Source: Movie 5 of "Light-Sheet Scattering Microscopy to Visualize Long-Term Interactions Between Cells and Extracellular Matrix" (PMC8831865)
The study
The authors image 3D collagen matrices and the cells embedded in them with label-free light-sheet scattering microscopy (LSSM), which collects elastically scattered laser light, and combine it with light-sheet fluorescence microscopy.

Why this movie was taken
It is a further example of live human SK-MEL-5 melanoma cells in a collagen matrix. The rat tail collagen (2 mg/ml) is labelled with Atto 488; the cells carry no fluorescent label, so they are expected to be visible only by scattering. One merged panel; the colours are not stated for this movie, but green is probably collagen fluorescence and white/gray probably scattering, which comes from both fibres and cells. Stacks of 52 slices (0.82 µm step) were taken in both modes at 37 °C every 1.5 min for 2.5 h; a single slice is shown. Playback is not uniform: some time points are shown more slowly. No clock or scale bar is visible in the frames supplied.

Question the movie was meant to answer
What do the cells, the matrix and the region between them look like over time, and does the scattering signal differ from the fluorescence signal?

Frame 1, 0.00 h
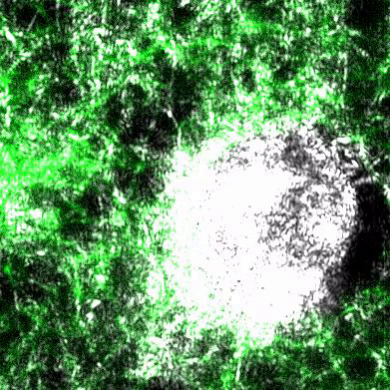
A melanoma cell sits inside a hydrated mesh of type I collagen, the main fibrous protein of the dermis that such tumours invade. In other 3D cultures, melanoma cells grip fibres through integrins, pull on them with actomyosin, and move either by blebbing through pores or by extending protrusions and cutting collagen with proteases. Atto 488 reports labelled collagen only, whereas scattering reports refractive-index differences in fibres, membranes and organelles alike, so filming both asks what cell and matrix each do at their shared border.

At the start the SK-MEL-5 cell, or possibly a tight cluster, is rounded, with no clear long protrusion in this slice. Its interior scatters far more strongly than the fibres, probably from densely packed organelles and perhaps melanosomes; saturation hides much of the detail. A grainy, weaker-scattering zone lies to one side and could hold the nucleus, though nothing labels it. Collagen forms an uneven network with sparse pockets and a few straight fibres. Along most of the border, matrix signal merges with the cell, suggesting close contact, but one flank faces a crescent nearly empty of both signals. That could be a fluid-filled gap left by retraction or matrix removal, or a shadow the cell casts in the light sheet. A single frame cannot show traction or movement.

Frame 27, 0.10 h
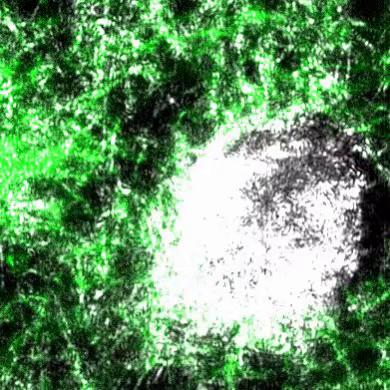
The melanoma cell is alive inside but barely travelling: over about 18 minutes, counting the recorded images at 1.5 min each, its contents rearrange and its outline changes modestly while it keeps its place in the matrix. The weak-scattering region shifts in steps, ending as a band under the upper border as the area below fills with strong scatterers. Organelles carried by the cytoskeleton, or the cell rolling or shifting through the optical slice, could each cause this. Such reshaping weakens my earlier suggestion that the zone is the nucleus.

The cell's upper-left shoulder draws in slightly while its lower flank beside the empty crescent bulges outward, probably by cortical actomyosin pushing cytoplasm toward less resistance. The crescent narrows there but persists, which fits a compliant fluid gap without excluding a shadow. No long protrusion forms.

Labelled collagen above, beside and below the cell all shifts the same way by about one twentieth of a cell width. A pull would draw opposite sides toward each other, so this is sample drift and no broad traction is evident. A thin scattering fibre near the shoulder fades early; bending out of the slice is as plausible as cell traction.

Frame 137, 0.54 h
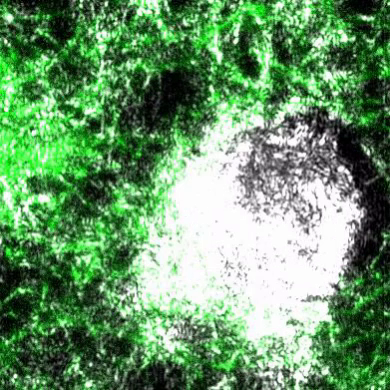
The melanoma cell draws away from the matrix along its upper-right flank and spreads on the opposite side. The empty crescent first lengthens up around that shoulder, then strong scatterers fill in along the lower and lower-left border, mixing with labelled collagen. Cortical contraction pushing cytoplasm that way is probable, though the cell tilting through the slice could look similar.

Across the widened gap, a thin scattering strand appears, marked by the authors' arrowhead. It next shows as a bright spot nearer the cell, with a faint streak leading toward the cell surface, and ends as a faint line again. It carries little collagen label, so it could be a retraction fibre, a fine protrusion or a poorly labelled fibril under tension; scattering alone cannot decide. The light reaching it weakens my idea that the crescent is only shadow. The image is held unchanged mid-interval, so that stillness is not biological.

The surrounding collagen keeps drifting as one piece, without closing in on the cell, which argues against strong, far-reaching traction.

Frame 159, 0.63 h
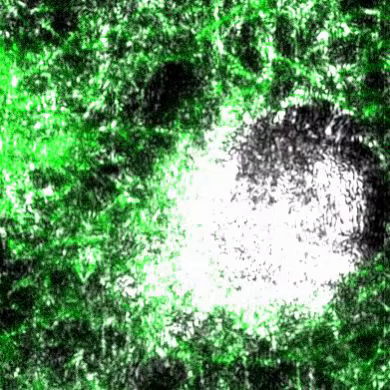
The melanoma cell takes back much of the lower extension it had just made, so that spreading was a reversible probe rather than the start of migration. Strong scatterers withdraw from the lower border over several minutes, most clearly in the first half of the interval. The cell probably let go of weak adhesions while cortical actomyosin pulled cytoplasm inward, although tilting out of the slice could look similar. Labelled collagen shows again where the cell retreats, with no new empty gap, so this border shows no clear sign of matrix removal.

On the opposite side, strong scatterers fill the right flank, and the weak-scattering zone becomes a cap under the upper border. The marked strand soon disappears, by detachment or by leaving the slice. Above the cap, a dark space begins to open under the collagen rim, and a short bright bridge crosses it several times at nearly the same point, running from the cell's grainy margin to the rim. Because they span the space, these streaks are more probably tethers or fine protrusions than blebs. Grains refill the space between appearances, so it is not yet a stable void.

The surrounding collagen drifts together on all sides, so strong traction is still not evident.

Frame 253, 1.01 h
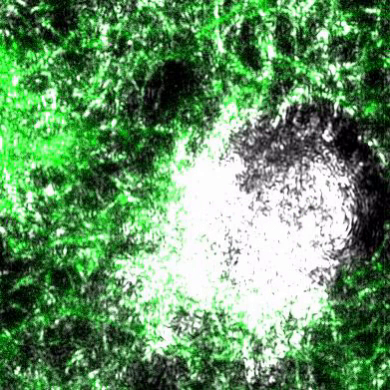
The melanoma cell repeats its earlier cycle: it spreads again into the collagen along its lower and lower-left border, then draws in its opposite flank. Strong scatterers advance among labelled fibres by mid-interval; the lower-left part later thins while patches below persist. Meanwhile the right edge recedes and the dark crescent widens. This recurring opposition fits cortical contraction shifting cytoplasm from side to side, though rocking through the slice remains possible.

At the shoulder, several short scattering strands bridge the gap, including the one the authors mark. They shorten and fade, leaving only a bright grain near the cell, so these structures turn over within a few recorded images. With little collagen label, they are probably retraction fibres or fine protrusions, but unlabelled fibrils are not excluded. Repeated images make them look steadier than they were.

The collagen facing them does not visibly move as they fade, so any force they carry is probably small or local.

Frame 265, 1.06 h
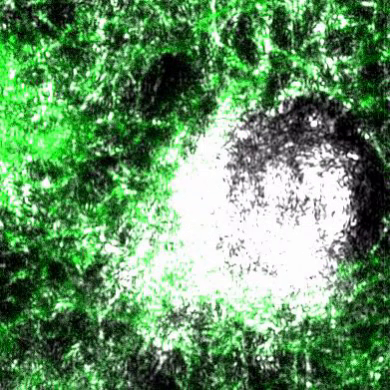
The melanoma cell again gives up ground along its lower border, while its lower-left flank keeps its hold in the collagen. Strong scatterers pull back from the lowest extension early in the interval and labelled fibres show there again, with no new cavity, which fits release of weak adhesions and cortical contraction better than collagen digestion.

Inside, the weak-scattering region first reaches down beside the left half, then breaks up as strong scatterers return, so the cytoplasm is still being redistributed or the cell is rocking through the slice.

At the shoulder, short strands change from one image to the next: two slender bridges, then a bright grain with forked streaks, then the grain alone. This turnover shifts my earlier preference from retraction fibres toward active fine protrusions, perhaps filopodia, although strands could be slipping out of the slice.

Collagen near and far shifts slightly together, which indicates drift rather than local pulling.

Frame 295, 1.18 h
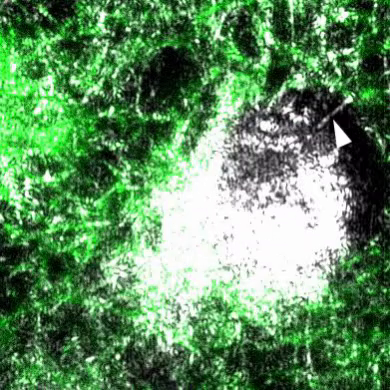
The melanoma cell pulls its upper-right shoulder and upper-left flank back from the matrix and stays tethered at the shoulder by thin strands. In the first half of the interval the grainy material in the shoulder clears, leaving a darker gap, while the collagen rim outside it keeps its outline. The gap is therefore probably space the cell vacated. On the upper left, slanted collagen streaks become distinct as strong scatterers withdraw from them.

On the right of the shoulder, a strand from nearly the same place on the rim is already present early, comes and goes, shortens to a stub, and finally lengthens into the strand the authors mark, reaching the cell's grainy margin. Slender bridges also cross the left part from mid-interval. Repeated use of one site suggests either a lasting tether tilting in and out of the slice or a point where the cell re-attaches. Since the right strand does not wait for the withdrawal, its timing does not separate retraction fibres from filopodia.

Strong scatterers first crowd the weak-scattering zone into a small patch; it then widens again, with bright grains gathering above it. Late in the interval the left flank spreads modestly among labelled fibres.

The collagen at the anchor moves only with the general drift, so any pull is weak or below what this slice resolves.

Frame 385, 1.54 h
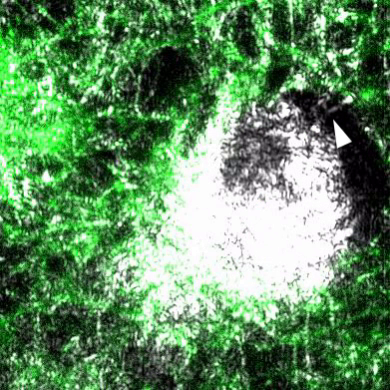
The melanoma cell holds its outline almost unchanged, and the main event is the loss of the long tether at its upper-right shoulder. Only three different recorded images, about three minutes, make up this interval; the rest is repetition, so the apparent calm is mostly display. The dark gap has about the same width at the end as at the start, and the lower-left spread also persists.

Inside, bright grains regroup near the inner shoulder, and the weak-scattering zone becomes grainy, then re-forms as a patch toward the upper left. Contents can thus rearrange within a minute or two while the cell border stays put, which fits cytoskeletal transport or slight rolling through the slice.

The marked strand keeps its bright outer end at the collagen edge but first shortens, then breaks down into a short, flatter piece, with another fragment beside it. As the cell margin has not clearly advanced, slackening, breakage or reabsorption of a membrane tether, or tilting out of the slice, are all possible. The anchoring collagen does not recoil visibly when the strand is lost, so it was carrying little force or the recoil was too small to see here.

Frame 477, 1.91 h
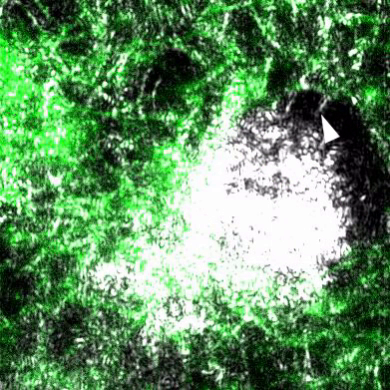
The melanoma cell pulls back from its upper-right shoulder again and pushes into the collagen on its lower-left side, so the side-to-side cycle continues without net travel. A bright knob first stands in the shoulder gap. The gap then darkens, and two slender bridges span it, the left one roughly where the knob had been. The knob may have stuck to the collagen and been drawn out as the cortex contracted, which favours retraction fibres, though tilt through the slice could mimic this. The marked strand now meets the collagen at a different point, so it is probably not the earlier one. Both bridges persist through later changes in the cell, then the left shortens and the right fades in part.

Strong scatterers spread among labelled fibres at the lower left while the lower-right border thins. The weak-scattering zone breaks up into grains and a small deeper patch. Some fibres above the cell change appearance, but without consistent movement toward it, so matrix pulling remains unproven.

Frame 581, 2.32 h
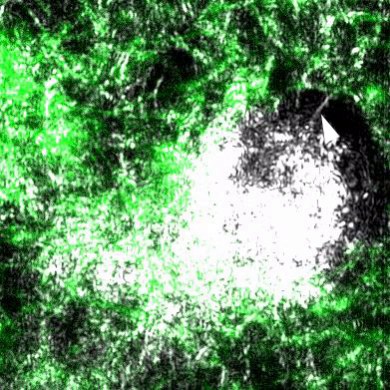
The melanoma cell now reaches further into the collagen on its lower-left side than at any earlier point, while its rounded body stays put. Two straight scattering streaks diverge from that flank early on. The lower one soon fades and the left one persists unevenly, then grainy scatterers spread widely among labelled fibres. The streaks could be slender protrusions, the first long ones here, or collagen fibres drawn taut by the cell. Either would suggest firmer adhesion on this side, though fibres tilting into the slice could look similar.

At the opposite shoulder, the marked strand grows from a short stub into a straight bridge while its collagen end stays roughly fixed, which fits a tether stretched as the cortex withdraws. The weak-scattering zone is squeezed to the upper rim, then re-forms toward the upper left, so the contents keep shifting.

A bright speck in the dark crescent barely moves throughout. A free particle in fluid should drift away, so it is probably attached to unseen material, and the gap may not be purely fluid.

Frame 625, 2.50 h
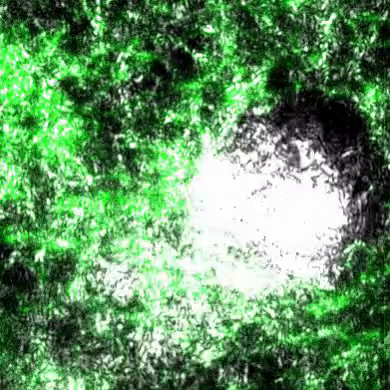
The melanoma cell gives up part of its furthest reach on the left, so even that spreading was not the start of migration, while its upper-right shoulder stands farther from the collagen than before. Strong scatterers first gather into a denser band along the lower border, then break into patches among labelled fibres. No new cavity opens there, which again fits release of weak adhesions rather than collagen digestion. At the shoulder the collagen rim keeps its outline as the dark space beneath it deepens to about a quarter of a cell width, and the strongly scattering body becomes more compact.

Strong scatterers also crowd the weak-scattering zone, which briefly re-forms before shrinking to a grainy rim. The marked bridge is soon lost, and a short spike appears briefly at the inner shoulder. On the right flank, a curved streak emerges and lasts to the end, probably another tether or fine protrusion. The speck in the crescent stays at the same place relative to the collagen, though not in every image, which supports its attachment to unseen material.

Over the recording the cell reshapes repeatedly without clear net travel through the matrix, and the surrounding collagen shows no sustained pull toward it beyond shared drift. Scattering shows the cell and thin strands that the collagen label largely misses, but cannot identify the strands.

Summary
An SK-MEL-5 cell rests in a collagen mesh that it probably grips through integrins and deforms against with actomyosin, although neither is labelled. Times below are playback times; held images distort them. Counting recorded images at 1.5 min each, 0.10 h on playback is about 18 min, and 1.18–1.54 h spans only about 3 min.

At 0.00 h the cell is rounded and touches matrix along most of its border, with a narrow dark crescent on one flank. By 0.54 h it draws back from its upper-right shoulder and spreads along its lower side, then takes much of that back by 0.63 h. A second lower advance and partial retreat follow at 1.01–1.06 h. The shoulder withdraws further by 1.18 h and holds nearly steady to 1.54 h. Lower-left spreading peaks near 2.32 h and partly reverses by 2.50 h.

Beneath these reversals lies a lasting change. The shoulder gap grows from nothing to about a quarter of a cell width while the collagen rim keeps its outline, and the strongly scattering body becomes more compact. Cell and matrix drift together by roughly one sixth of a cell width, so no directed migration is shown. Tilting through the single slice could contribute to every shape change.

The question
The movie answers it partly. The cell stays compact but reshapes repeatedly. The matrix remains an uneven fibrous network; once the shared drift is removed, it shows no consistent movement toward the cell. The region between them differs by side: scatterers intermingle with labelled collagen at the lower left (1.06, 1.91 h), while a dark gap crossed by strands lies at the upper right (1.91 h, with remnants near the flank at 2.50 h).

The two signals clearly differ: scattering shows the unlabelled cell and strands with little collagen label, whereas Atto 488 shows only matrix. Saturated scattering hides collagen at the border in the merge, and scattering cannot say whether strands are membrane or collagen. The gap is probably mostly real space: a sharp collagen rim bounds it, and another movie of this study shows similar collagen-free spaces, crossed by threads, where SK-MEL-5 cells have withdrawn. A partial shadow is not excluded.

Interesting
First, the shoulder gap widens overall while the lower-left flank stays in contact with collagen. This could mean polarised adhesion or slow compaction of the cell. I am confident of the widening in this slice, less of the cause. Full stacks with a membrane dye would exclude tilt and shadow; blocking β1 integrin or myosin II would test mechanism.

Second, thin strands, which the authors call ultrathin filamentous structures, recur at a few places on the rim, including one used both early and late (0.63, 1.91 h). Some are present before the cell withdraws further (1.18 h), so lasting tethers, repeated filopodia and unlabelled fibrils all remain possible. Membrane and actin labels would identify them, and laser cutting with recoil would test tension.

Third, the weak-scattering zone moves and breaks up between successive images, then shrinks to a grainy rim by 2.50 h. Organelle flow, whole-cell rolling or a shifting nucleus could explain this; I am sure of the change, not of its cause. Live nuclear and mitochondrial dyes imaged in three dimensions would separate these.

